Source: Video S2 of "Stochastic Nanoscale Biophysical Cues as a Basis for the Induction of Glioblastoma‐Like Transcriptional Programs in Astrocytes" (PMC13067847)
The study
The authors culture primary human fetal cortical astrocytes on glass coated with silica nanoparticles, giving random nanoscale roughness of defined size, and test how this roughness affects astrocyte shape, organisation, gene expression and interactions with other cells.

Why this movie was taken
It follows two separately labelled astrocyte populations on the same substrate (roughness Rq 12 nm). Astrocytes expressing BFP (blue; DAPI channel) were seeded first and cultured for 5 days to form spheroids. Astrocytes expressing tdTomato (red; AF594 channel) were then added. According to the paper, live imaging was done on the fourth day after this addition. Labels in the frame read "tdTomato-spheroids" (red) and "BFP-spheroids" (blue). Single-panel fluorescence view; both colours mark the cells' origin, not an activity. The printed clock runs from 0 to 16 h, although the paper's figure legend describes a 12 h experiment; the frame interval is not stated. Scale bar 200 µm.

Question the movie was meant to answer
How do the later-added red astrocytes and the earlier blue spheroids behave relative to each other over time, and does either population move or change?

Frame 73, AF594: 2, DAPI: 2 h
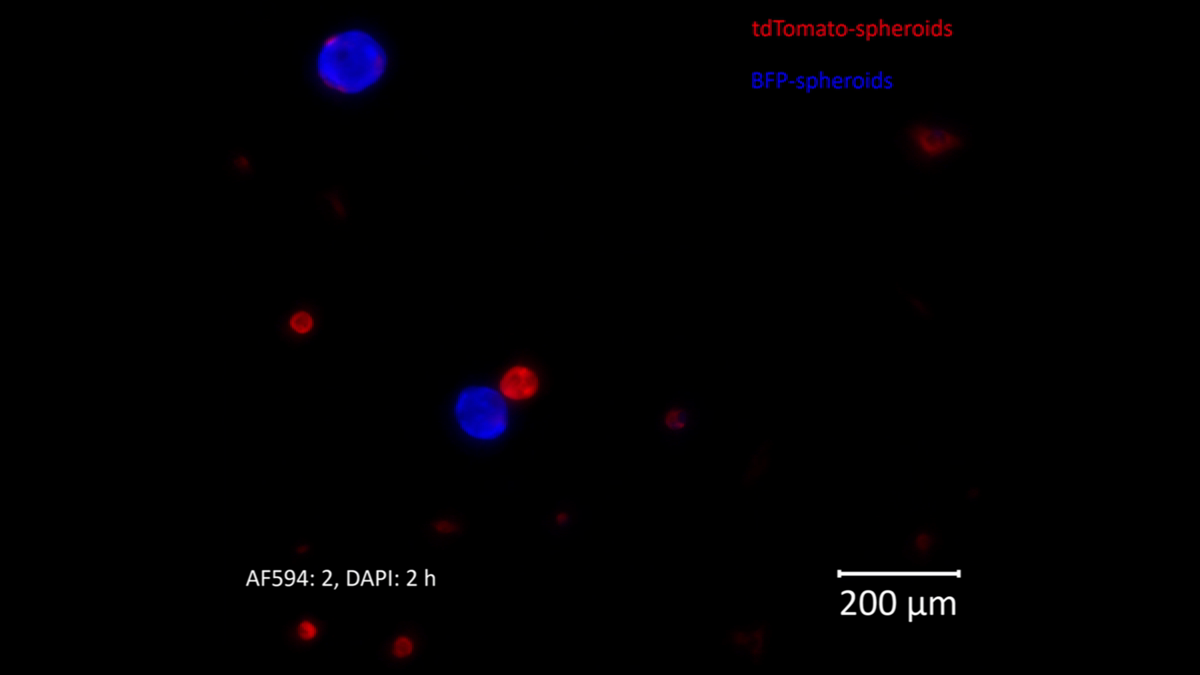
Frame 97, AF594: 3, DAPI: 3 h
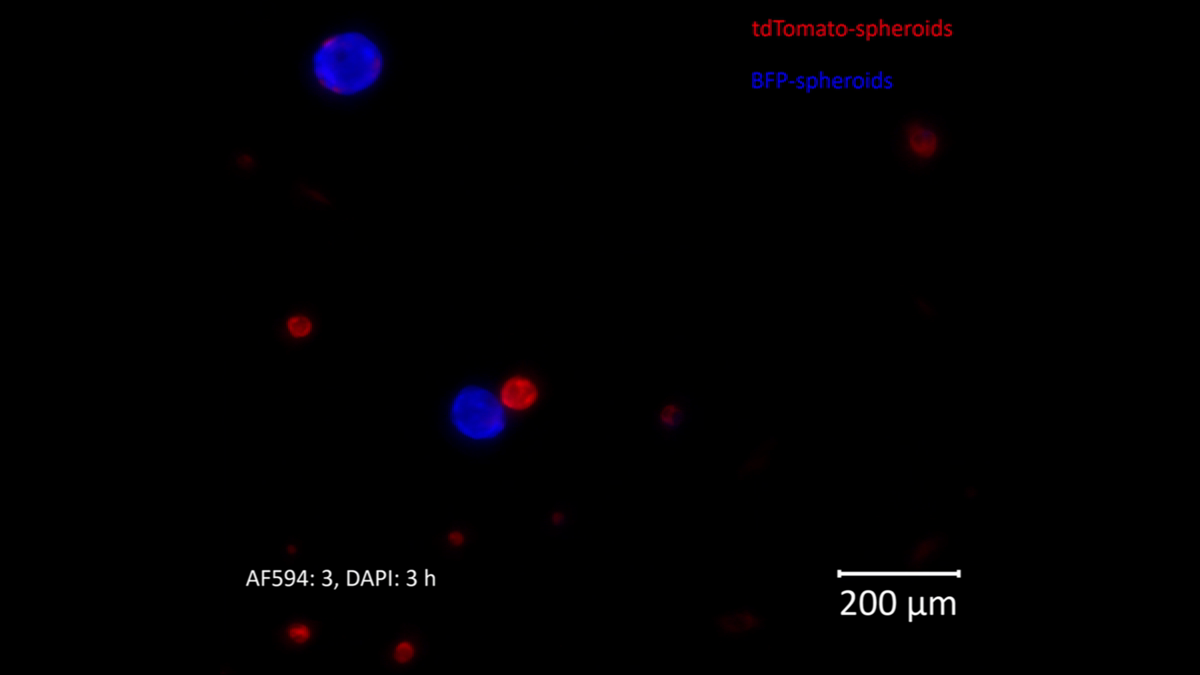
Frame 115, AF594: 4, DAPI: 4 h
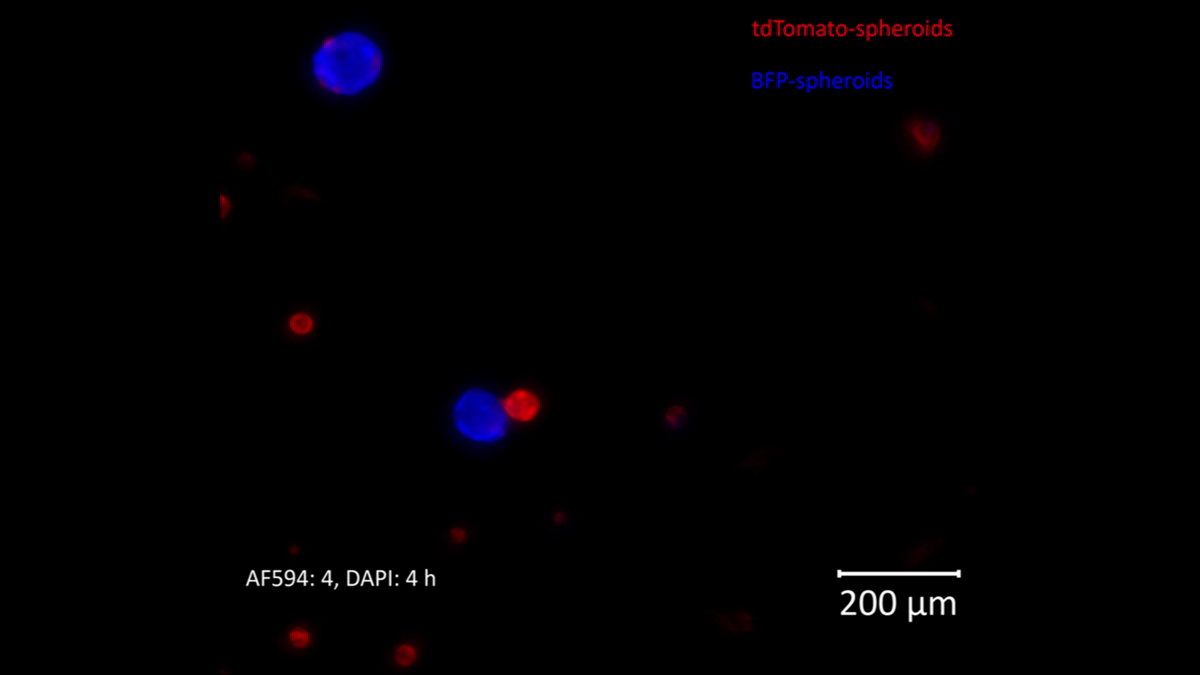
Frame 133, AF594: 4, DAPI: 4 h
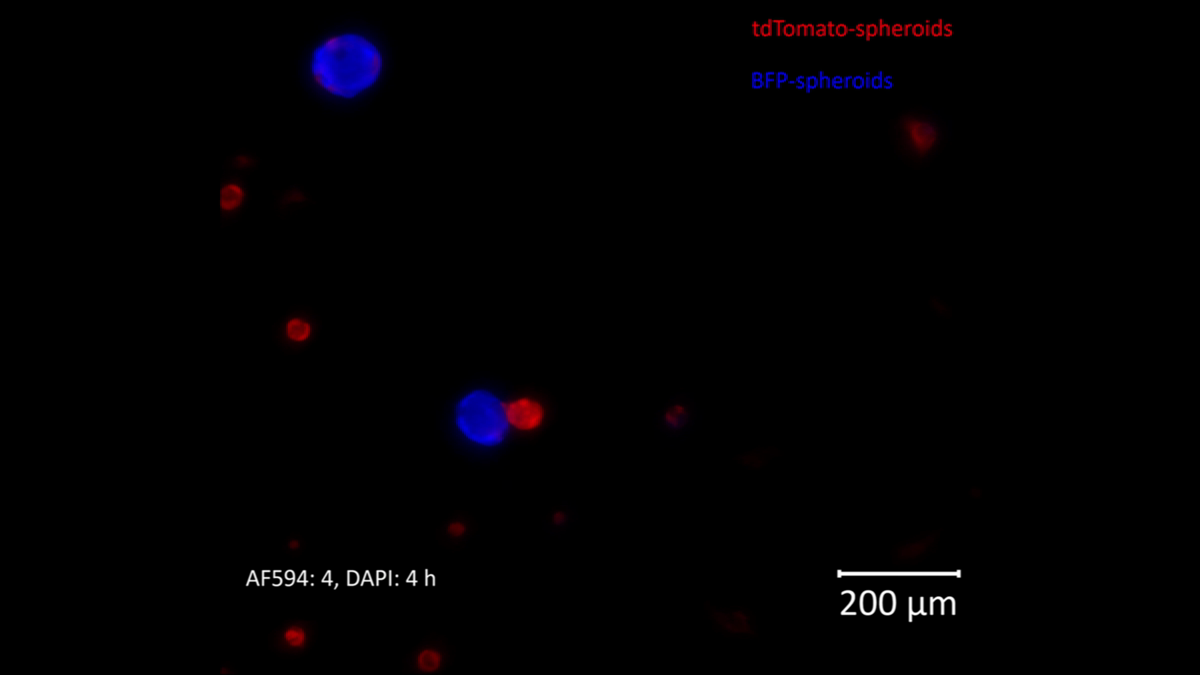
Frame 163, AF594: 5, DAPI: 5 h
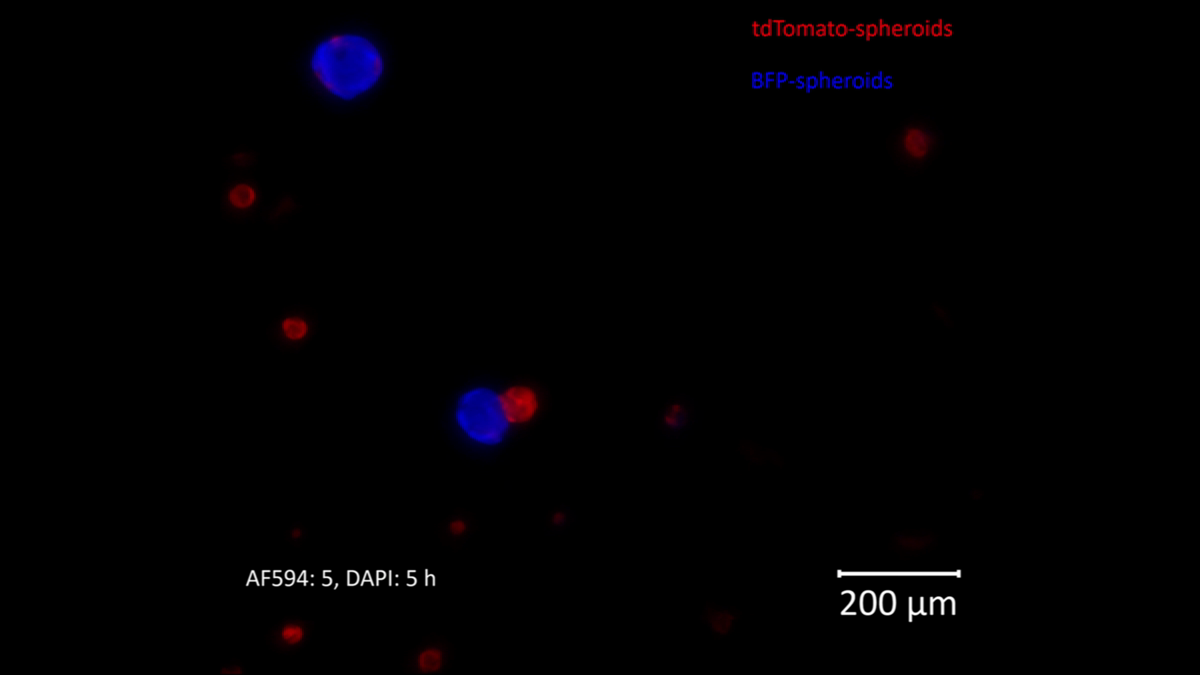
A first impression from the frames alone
Aggregates round toward a common outline, but the label boundary stays sharp, giving a stable two-domain body. The cluster touches by about 2 h, broadens its contact at 5-6 h and becomes a cap sharing a smoother outline by about 11 h. The boundary between labels stays sharp to 16 h. Tissue fusion is generally described as neck growth and rounding, with mixing depending on how easily cells change neighbours. Outline rounding without visible exchange suggests aggregates that deform as cohesive units (inference). Possible causes are jammed or matrix-bound interiors, a barrier-like surface layer, or a cohesion difference between 9-day and 4-day aggregates. The narrow two-label zone seen around 6-7 h shrinks later, so it was probably overlap. A projected widefield view cannot exclude mixing in depth.

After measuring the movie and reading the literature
Merged astrocyte clusters round up but stay two-coloured
In the one merger filmed, a younger red ball of astrocytes docked on an older blue one and the pair took on a nearly round shared outline, mostly within eight hours, while the two colours stayed in separate halves to 16 hours in this flat view.

This rests on one docking event (1 of 1 in the only labelled movie). The tests that would prove absence of mixing or identify its cause (optical sections, nuclear tracking, longer imaging, same-age pairs) cannot be run here.

A younger red aggregate (61 µm) reaches an older blue spheroid (90 µm). Outlines join at 2.2-2.4 h, contact widens to 68 µm by 7.9 h and then stops, following a saturating curve with a 3.5 h constant. The pair's aspect ratio falls from 1.88 to 1.15, mostly by 8 h. The undocked spheroid used for comparison drifted from 1.06 to 1.16, so 'nearly round' is as far as I go.

The colours stay in separate domains. I asked whether two undeformed bodies overlapping in height could look like this: simulated at the real separation, they overlap by 0.40-0.43 with edges crossing 21-25 µm, against 0.25 and about 1 µm observed. The blue face is flattened, and texture and cap rotate together by about 20 degrees. True adhesion and deformation are well supported. Simulated label spread of 10 µm would have raised overlap to 0.42, and cross-boundary signal does not rise from 7.3 to 16 h. Large-scale mixing in the projected view is therefore unlikely over this period.

Several results cut the other way. A small red excess lies inside the blue edge and stays constant. Thin slivers of each colour cross the rim after about 11 h. The two-label zone drops in one step at frames 324-330 as the pair jumps about 13 µm alone, so the sharper late edge is partly a tilt, and overlap then creeps from 0.20 to 0.25. Pixel correlation proved insensitive to modest mixing.

The ordinary explanation is best: shape relaxes in hours, cells swap neighbours more slowly. Jamming, matrix, barrier layer and age-dependent cohesion are untested guesses.

The paper shows this event in Figure 3c and draws two-domain bodies in Figure 3a, while calling it fusion and incorporation. The passages I read do not discuss the boundary. Figure 3b has two-toned and uniformly magenta bodies, so separation may be temporary. The nearest paper opened, on cardiac spheroid pairs, reports distinct regions persisting during fusion of two cell types; mature cartilage spheroids also keep interfaces. What remains new is one measured astrocyte pair, plus a caution: colocalization at spheroid level does not show cell mixing.

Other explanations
1. Separate undeformed aggregates overlapping in height (about 3%). Tested and rejected: simulated overlap 0.40-0.43 and edge crossing 21-25 µm, against 0.25 and about 1 µm. A deformed pair with a tilted interface remains possible and would explain part of the two-label zone.
2. Mixing that is limited, hidden in depth or slower than 16 h (about 35% that substantial mixing would appear over days; compatible with the main explanation). For: static red excess, crossing slivers, uniformly magenta bodies in Figure 3b. Against: no rise from 7.3 to 16 h, and 10 µm of extra spread would have been visible. Magenta bodies may instead come from single-cell incorporation or red lying above or below blue.
3. Cohesion difference between older and younger aggregates (about 15%). For: red becomes a cap. Against: contact is static after 8 h with no engulfment; unequal size alone can give a cap.
4. Surface or matrix barrier (about 10%). Untested.
5. Threshold or bleaching artefact (below 5%). Both labels dim; relative thresholds, free-edge and halo controls were used.

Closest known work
Nearest: PMC5929561 (opened), GFP/RFP and marker-stained cardiac spheroid pairs. Same: pairs shorten within 19 h while heterotypic pairs keep distinct regions at 7 and 15 h. Differs: two cell types, fibroblasts migrate across; homotypic pairs coalesce 'evenly'. Left as new: one astrocyte-astrocyte pair, same cell type but different culture age, followed live with its boundary measured.
PMC13579038 (opened): mature chondrogenic spheroids keep interfaces and round slowly, young ones round and lose them; here rounding is fast and the boundary stays.
PMC7387529 (opened): neck-growth fusion against a liquid-drop model; matrix slows it.
PMC10483614 (opened): cancer cell clusters migrate, coalesce and re-round in Matrigel.
PMC8596109 (opened): labelled chondrocyte/stromal spheroids, cell-poor interface at 4 weeks.
PMC10520685 (abstract only): surface tension and sorting in glial-neuronal spheroids.
No astrocyte-astrocyte two-label fusion was found in ten searches of the open literature.

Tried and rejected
A check scale (measured a text row). Automatic red-patch angle, too noisy; blue-texture correlation used instead. Edge widths near first contact are unreliable. Gradual shrinking of the two-label zone as real boundary sharpening: rejected, one step with a jump of the pair. Whole-field drift for that step: rejected; the 384-390 and 432-438 jumps, by contrast, are shared by several objects. Overlap of undeformed bodies: rejected by simulation. My earlier statement that the pair ends 'as round as a single spheroid' is narrowed, because that control itself became less round. Pixel correlation is a weak mixing measure: it changed little until 20 µm of simulated spread, so the claim rests on overlap and cross-boundary signal. Video S1 as a control. Searches on arrested coalescence, tumour-spheroid mixing and assembloid boundaries gave no closer match.

